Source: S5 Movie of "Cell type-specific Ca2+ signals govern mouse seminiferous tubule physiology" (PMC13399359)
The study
The authors image calcium in the cell types of the mouse seminiferous tubule (Sertoli cells, peritubular cells and premeiotic germ cells), in acute slices and in the testis of anaesthetised mice, and ask which signals each cell type makes and how they are controlled.

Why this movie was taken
It is part of the basic in vivo description of Sertoli cells, with no hormone or drug treatment mentioned. An adult male AMH-Cre x GCaMP6f mouse expresses the calcium sensor in Sertoli cells, columnar cells that span the tubule wall from its base to the lumen. Intravital multiphoton imaging, one field of view. The movie opens with GCaMP6f fluorescence in green under a title banner; later frames use inferno pseudocolour (dark purple = low calcium, yellow-white = high; key at upper left). The paper gives about 2 frames per second for in vivo acquisition; the pseudocolour part is labelled 5x speed. No clock is printed. Scale bar 50 µm.

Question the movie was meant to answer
Does calcium change in Sertoli cells of the living testis without experimental stimulation, and if so where and for how long?

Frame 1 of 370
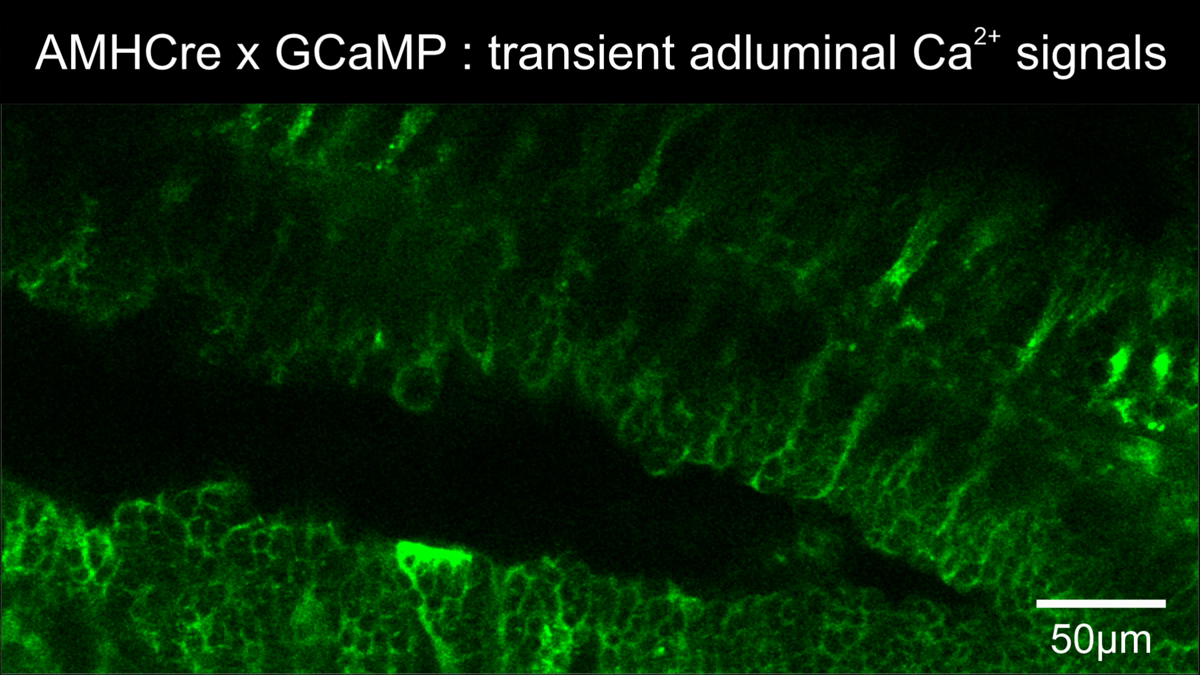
Sertoli cells are the nurse cells of the seminiferous epithelium. Each stands on the tubule's basal wall, sends a trunk to the lumen, and wraps thin cytoplasmic sheets around the germ cells maturing along its flanks. Tight junctions between neighbours near the base close off an adluminal compartment, where meiosis and spermatid development proceed and from which sperm are eventually released. In Sertoli cells generally, calcium is thought to influence junctions, cytoskeleton and secretion. The experiment asks whether it changes here without added stimulus, and in which part of the cell.

The tubule is cut lengthwise: the unlabelled lumen runs between two facing stretches of epithelium. The tissue on one side is too deep for a single wall and carries trunks leading to a second dark space, so it probably includes a neighbouring tubule lying back to back with this one. GCaMP6f fills only Sertoli cytoplasm, so germ cells appear as dark, round holes in a honeycomb of Sertoli processes, while trunks appear as streaks. Most of this network is dim, consistent with low resting calcium. One adluminal process is the exception: a patch about 30 µm wide is intensely bright at the lumen, with a thinner stalk beneath it, while adjacent processes stay dim. This is probably a local calcium rise caught in progress, but a single frame cannot exclude more sensor or thicker cytoplasm there; a prompt fall would argue for calcium. The same caution applies to several smaller bright spots far from this lumen, in or beside the neighbouring tubule.

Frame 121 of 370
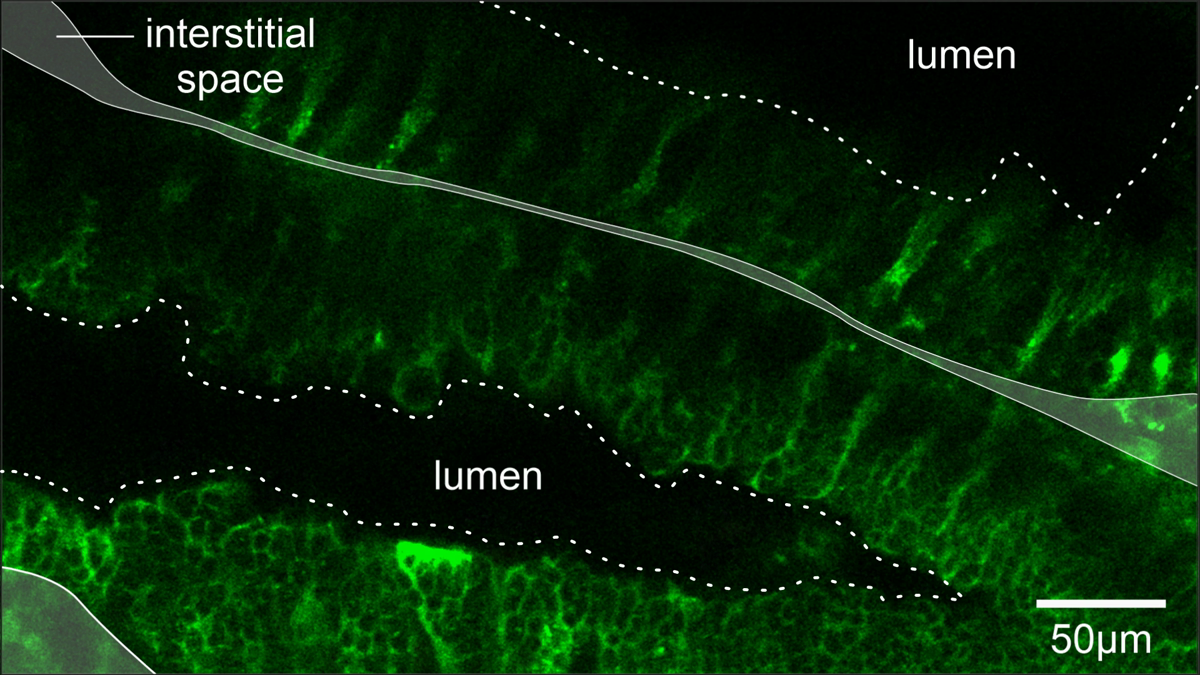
No calcium change can be read from this interval: the fluorescence repeats down to its fine grain, so this is one held image. The adluminal patch staying bright therefore says nothing about how long its signal lasts.

The outlines bear out the anatomy: the deep tissue on one side of the lumen is two epithelia back to back, belonging to neighbouring tubules with separate lumens. Their Sertoli cells stand base to base across a thin interstitial strip, and their trunks point in opposite directions, each toward its own lumen. Blood vessels and Leydig cells normally occupy such interstitium, and peritubular cells sheathe each tubule.

The two brightest deep spots thus lie near the base of the neighbouring tubule, where they could be basal Sertoli calcium. Others fall inside the interstitial wedge, so they are probably not Sertoli cells; autofluorescence or sensor expression in interstitial cells could explain them. Only the intense patch beside the lumen remains a clear adluminal candidate.

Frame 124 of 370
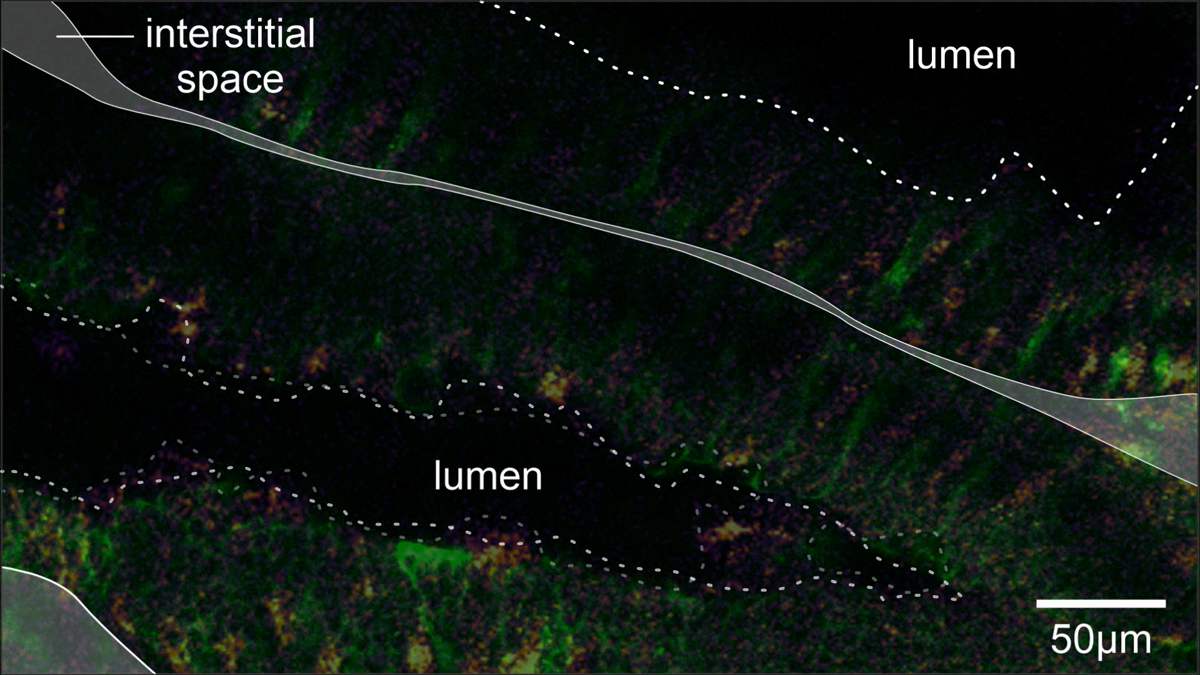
No calcium event can be read here: one image is dissolving into another, so the adluminal patch dims together with all the other Sertoli processes, and the emerging spots brighten together, because of the fade.

The incoming image still says something about the tissue. The epithelium borders the lower lumen along a different line, and at the narrow end a bright structure sits where the earlier view showed open lumen, while the interstitial strip and the other lumen's border keep their outlines. The two views were therefore probably taken at different times or slightly different depths, so a Sertoli process cannot be matched between them with confidence.

Raised GCaMP6f signal is emerging in scattered patches, some beside the lumen and others deeper or near the base, with no obvious counterpart at the original patch. That would fit a transient signal there, but the mismatch prevents that conclusion. The patches need to rise and fall within the coming recording to count as calcium events.

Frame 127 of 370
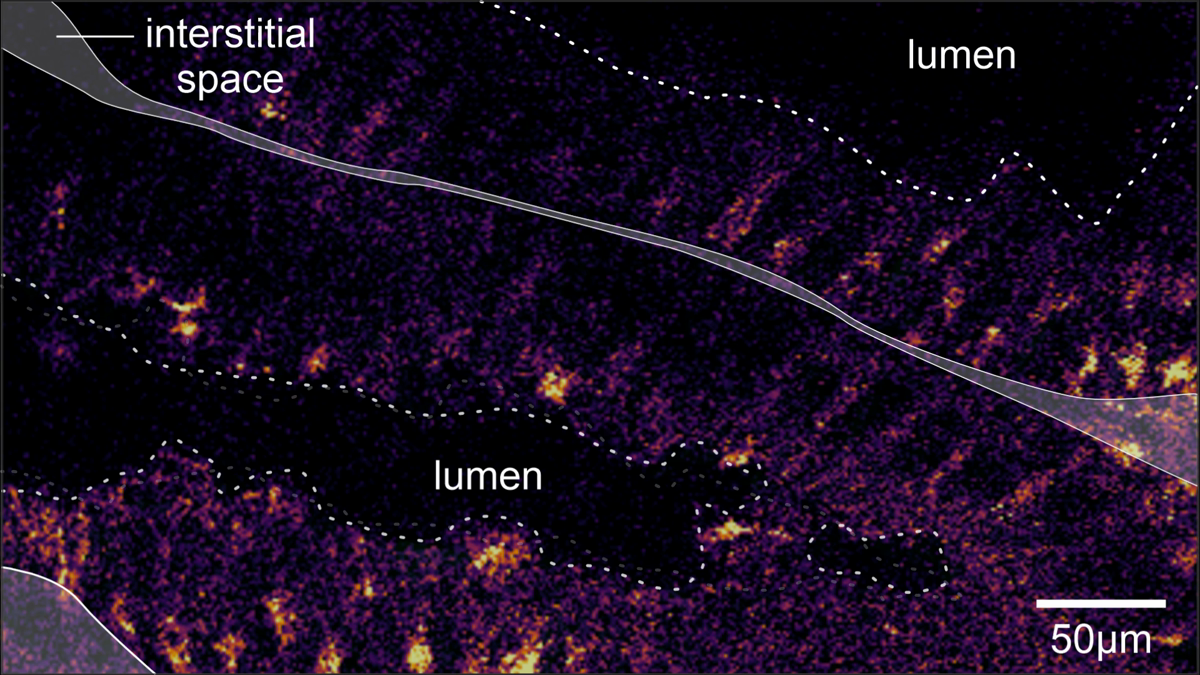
No calcium rise or fall can be timed yet, because the change is still the dissolve finishing. It leaves a starting map in which most Sertoli cytoplasm is low in calcium, with high signal confined to small parts of the epithelium.

The process that was so intense at the lumen is now indistinguishable from its dim surroundings, while a patch about 25 µm wide stands out just beside it. Local calcium signals in different adluminal processes at different times would explain this, but so could a shift in depth. Tissue now bridges the narrow end of the lumen and isolates a small pocket, which supports a changed view.

By contrast, bright spots at the base of the neighbouring tubule and in the adjoining interstitial wedge occur in both views. This persistence weakens my suggestion of basal calcium events there and favours steady fluorescence, perhaps autofluorescence, although repeated signalling at one site remains possible.

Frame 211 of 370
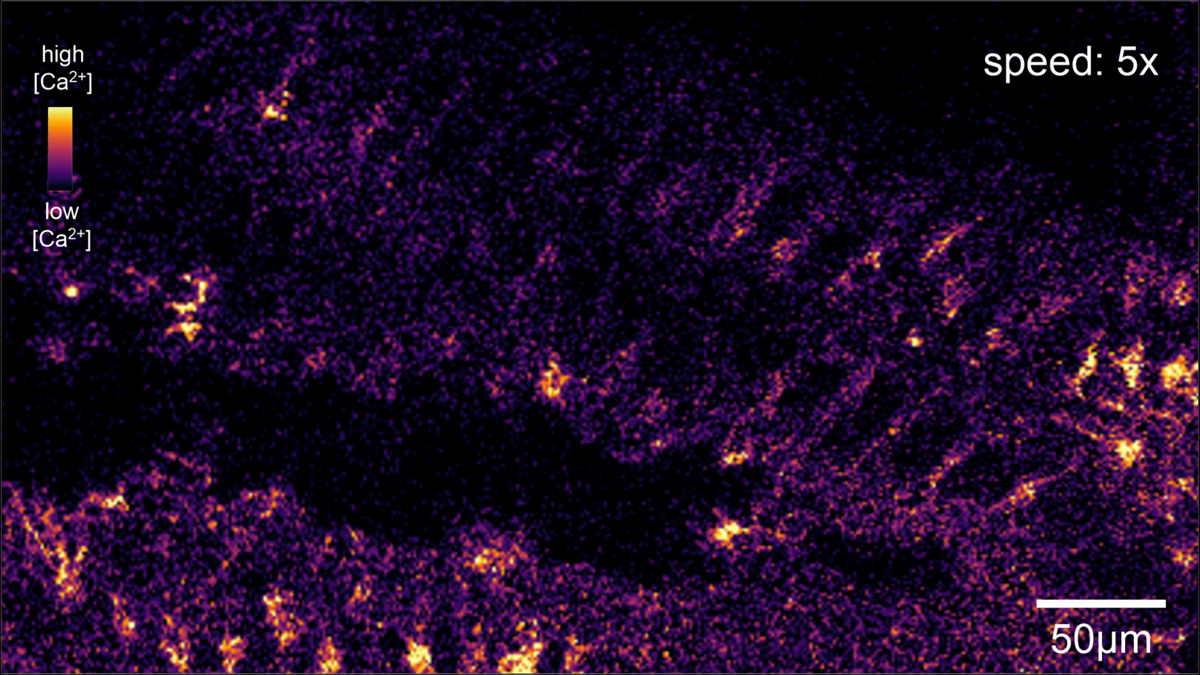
Calcium now appears to be changing in small parts of individual Sertoli cells rather than across the epithelium. The recording held a single image for most of this interval, so the differences belong to its first moments of real motion. Along one stretch of lumen border, a compact spot a few micrometres wide appears where signal had been low, a neighbouring branched patch extends farther into the epithelium, and another patch fades into its surroundings. Opposite changes so close together argue against a general brightness shift and fit separate signals in fine adluminal processes, though local tissue movement could mimic them.

Most other bright sites persist, including the deep spots in the lower epithelium and those around the interstitial wedge. They could be sustained calcium elevations or steady fluorescence. The patch I singled out beside the lower lumen looks only somewhat dimmer, too little to call a fall. No site has yet shown a complete rise and fall, so duration remains unknown.

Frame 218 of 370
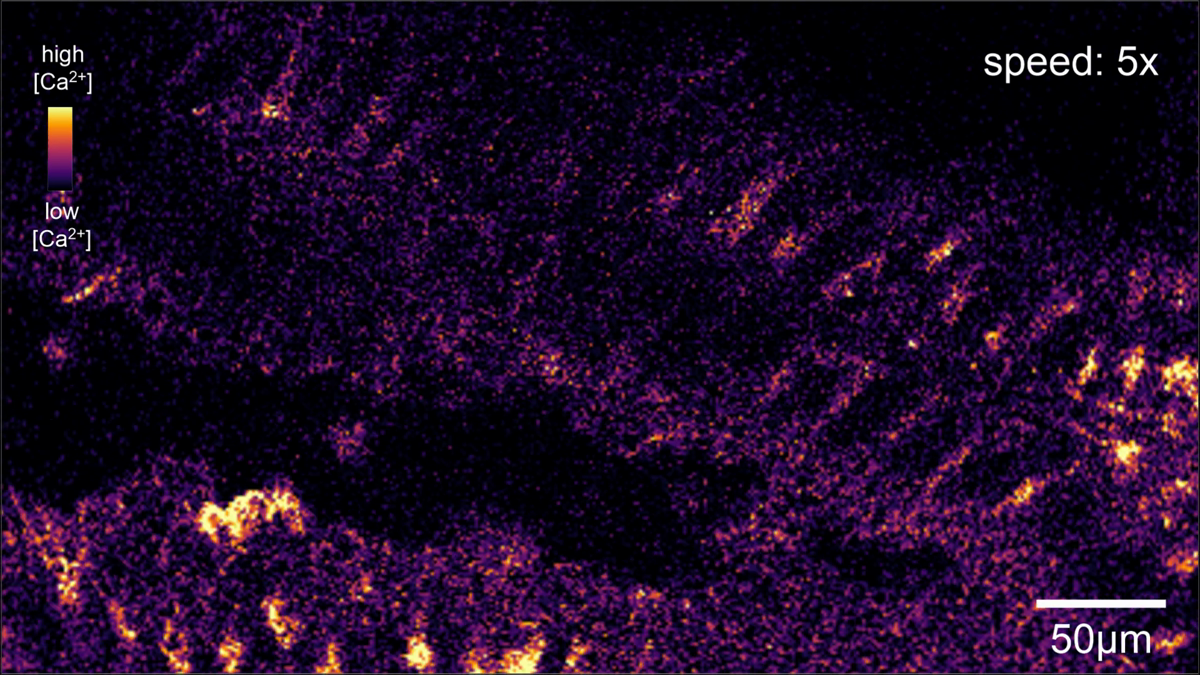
Sertoli cells are producing brief calcium transients in their adluminal processes, in the living testis without added stimulus. On the lower lumen border, one site brightens, reshapes into an arc and is dim again within about four frames, roughly 2 s if each frame is one acquisition. About 60 µm along, a second site then ignites and spreads from about 20 to 40 µm, back toward the first, and is still bright. Its scalloped outline suggests calcium filling cytoplasm moulded around germ cells, perhaps late spermatids. Release from internal stores or influx could drive this; the movie cannot say which.

On the opposite border, the branched patch and compact spot fade and a slanted process flares, then dims. The patch at the narrow end of the lumen also disappears. The surrounding tissue outlines hold, so local movement is a poor explanation.

Deep spots in the lower epithelium and around the interstitial wedge stay nearly fixed, which favours steady fluorescence or sustained calcium there.

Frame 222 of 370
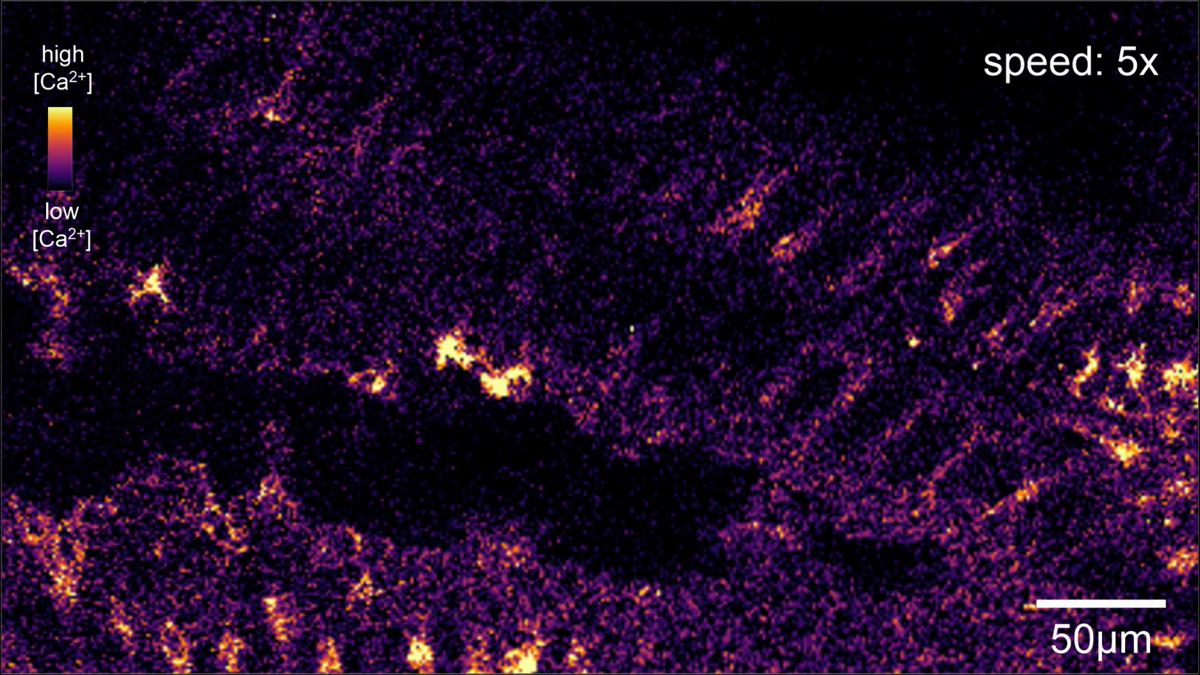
The Sertoli processes on the lower lumen border are clearing their calcium, while others across the lumen begin new transients. The large scalloped signal holds for one frame, breaks up over the next two, and by now has fallen to a faint meshwork. With the assumed frame timing, that fall takes about 2 s, probably as pumps return calcium to stores or expel it. The thin cytoplasmic outlines remain, so the tissue has not simply left the focal plane, although small shifts along this border suggest some movement.

On the opposite border, a small signal appears one frame before the current one, then rapidly becomes two adjoining intense lobes about 35 µm across. A smaller site lights up about 30 µm away, and a star-shaped one farther along. The dim epithelium between them suggests separate local events rather than one sweeping wave; whether they share a trigger is unknown. Deep sites stay nearly steady, so the clear transients remain adluminal.

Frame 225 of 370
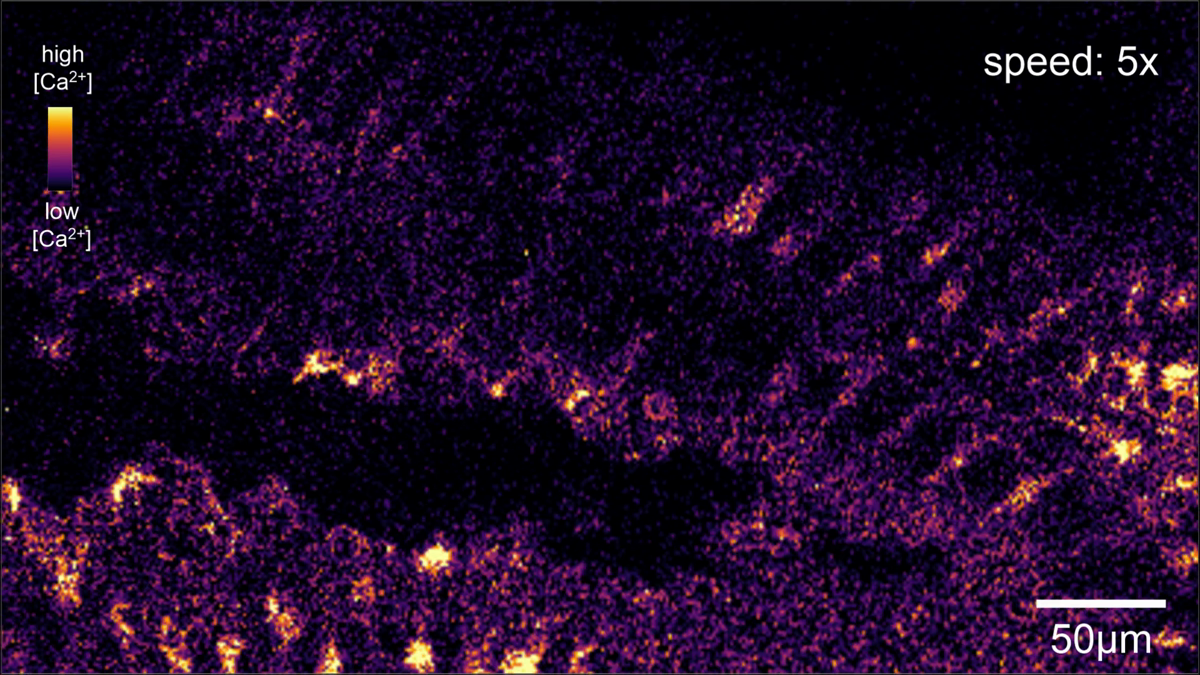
Calcium transients keep turning over at adluminal Sertoli processes, and one now travels along the lumen border. The smaller site beside the two-lobed signal intensifies, extends about 20 µm away from it over two frames (about 1 s on the assumed timing), then dims to a meshwork where it began while its newer part stays bright. Because the first part to rise is the first to fall, calcium probably spreads regeneratively, perhaps by release from internal stores, although successive firing of adjacent processes would look similar.

The two lobes complete a rise and near-complete fall in about 2 s, and the star-shaped site broadens, then almost disappears. Across the lumen, an arc peaks and starts to wane, probably in cytoplasm capping a germ cell, while a 12 µm spot flares last. These opposing phases argue against a shared brightness change or synchronous firing across the tubule. Deep sites remain nearly steady, again confining the clear transients to the lumen side.

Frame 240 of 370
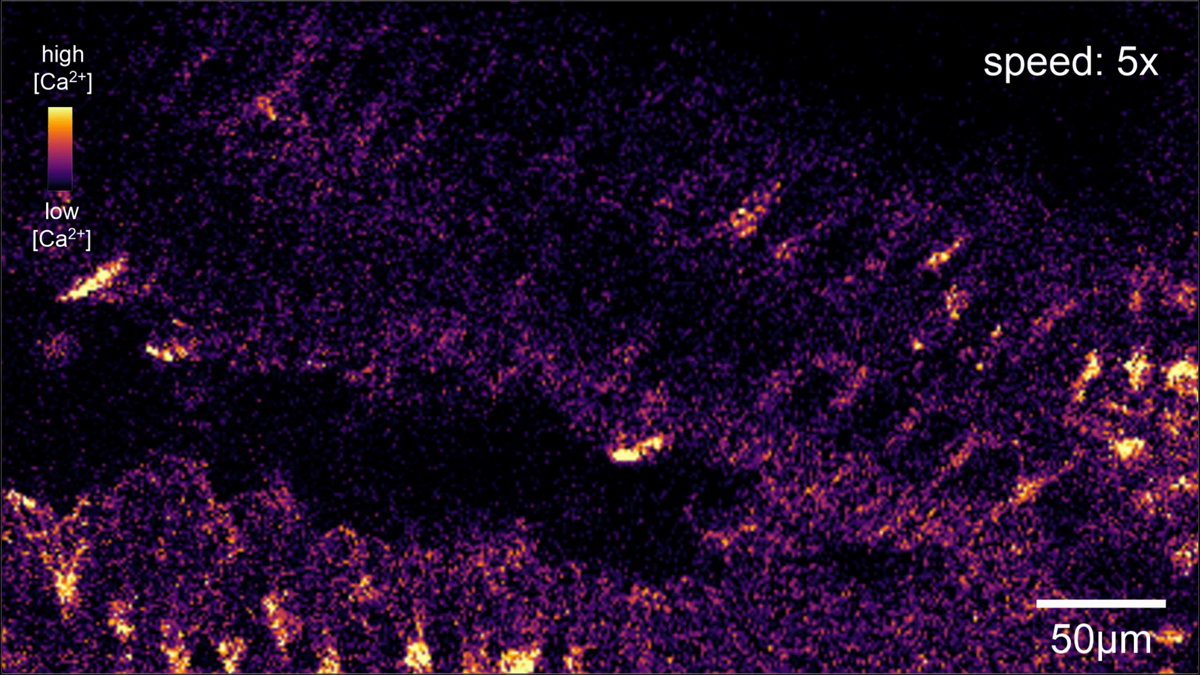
Sertoli calcium signalling is intermittent: the adluminal processes fall almost silent, then fire again singly or in small groups. The travelling signal, the arc and the compact spot are all nearly gone within two frames. A few isolated sites then flash on both lumen borders, and by frame 233 the border is uniformly dim.

A narrow column about 25 µm long next lights up from the lumen edge into the epithelium and is faint two frames later. It probably follows a Sertoli trunk or the sheets between germ cells, so these signals can extend toward the base. Its foot meets the stretch that fired about 5 s earlier (on the assumed timing), suggesting the same process or a neighbour can fire again.

After another lull, three sites now flare along the upper lumen border, two about 40 µm apart and one almost 200 µm away, with dim epithelium between. Independent firing explains this, though a shared trigger remains possible. Deep sites stay bright through both lulls, so they behave differently from these brief transients.

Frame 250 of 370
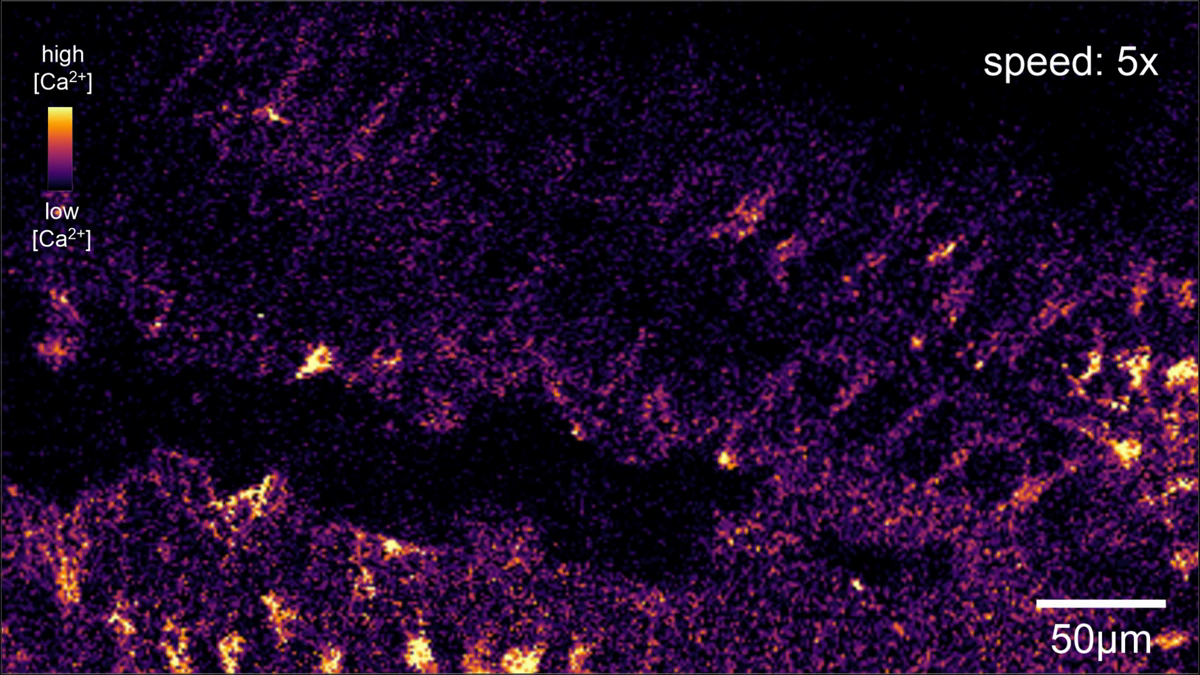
Calcium spreads along fine Sertoli processes, and its shape now follows the cells they enclose. On the upper border, the small site at the lumen grows within two frames into a zigzag column reaching about 30 µm into the epithelium. It has faded by frame 245, so the signal spread from the apical tip toward the base in about 1 s on the assumed timing, and stopped short of it. The slanted signal nearby shrinks to one end. Calcium then rises between these two sites, outlines a round, dark profile, and by frame 248 is strongest on its far side before fading. This probably traces a Sertoli sheet wrapped around a germ cell.

On the lower border, two sites about 40 µm apart flare in turn near the narrow end, while another builds more gradually and broadens into a meshwork that is still bright, so durations differ. A fresh spot opposite confirms continued turnover. The deep sites remain nearly steady.

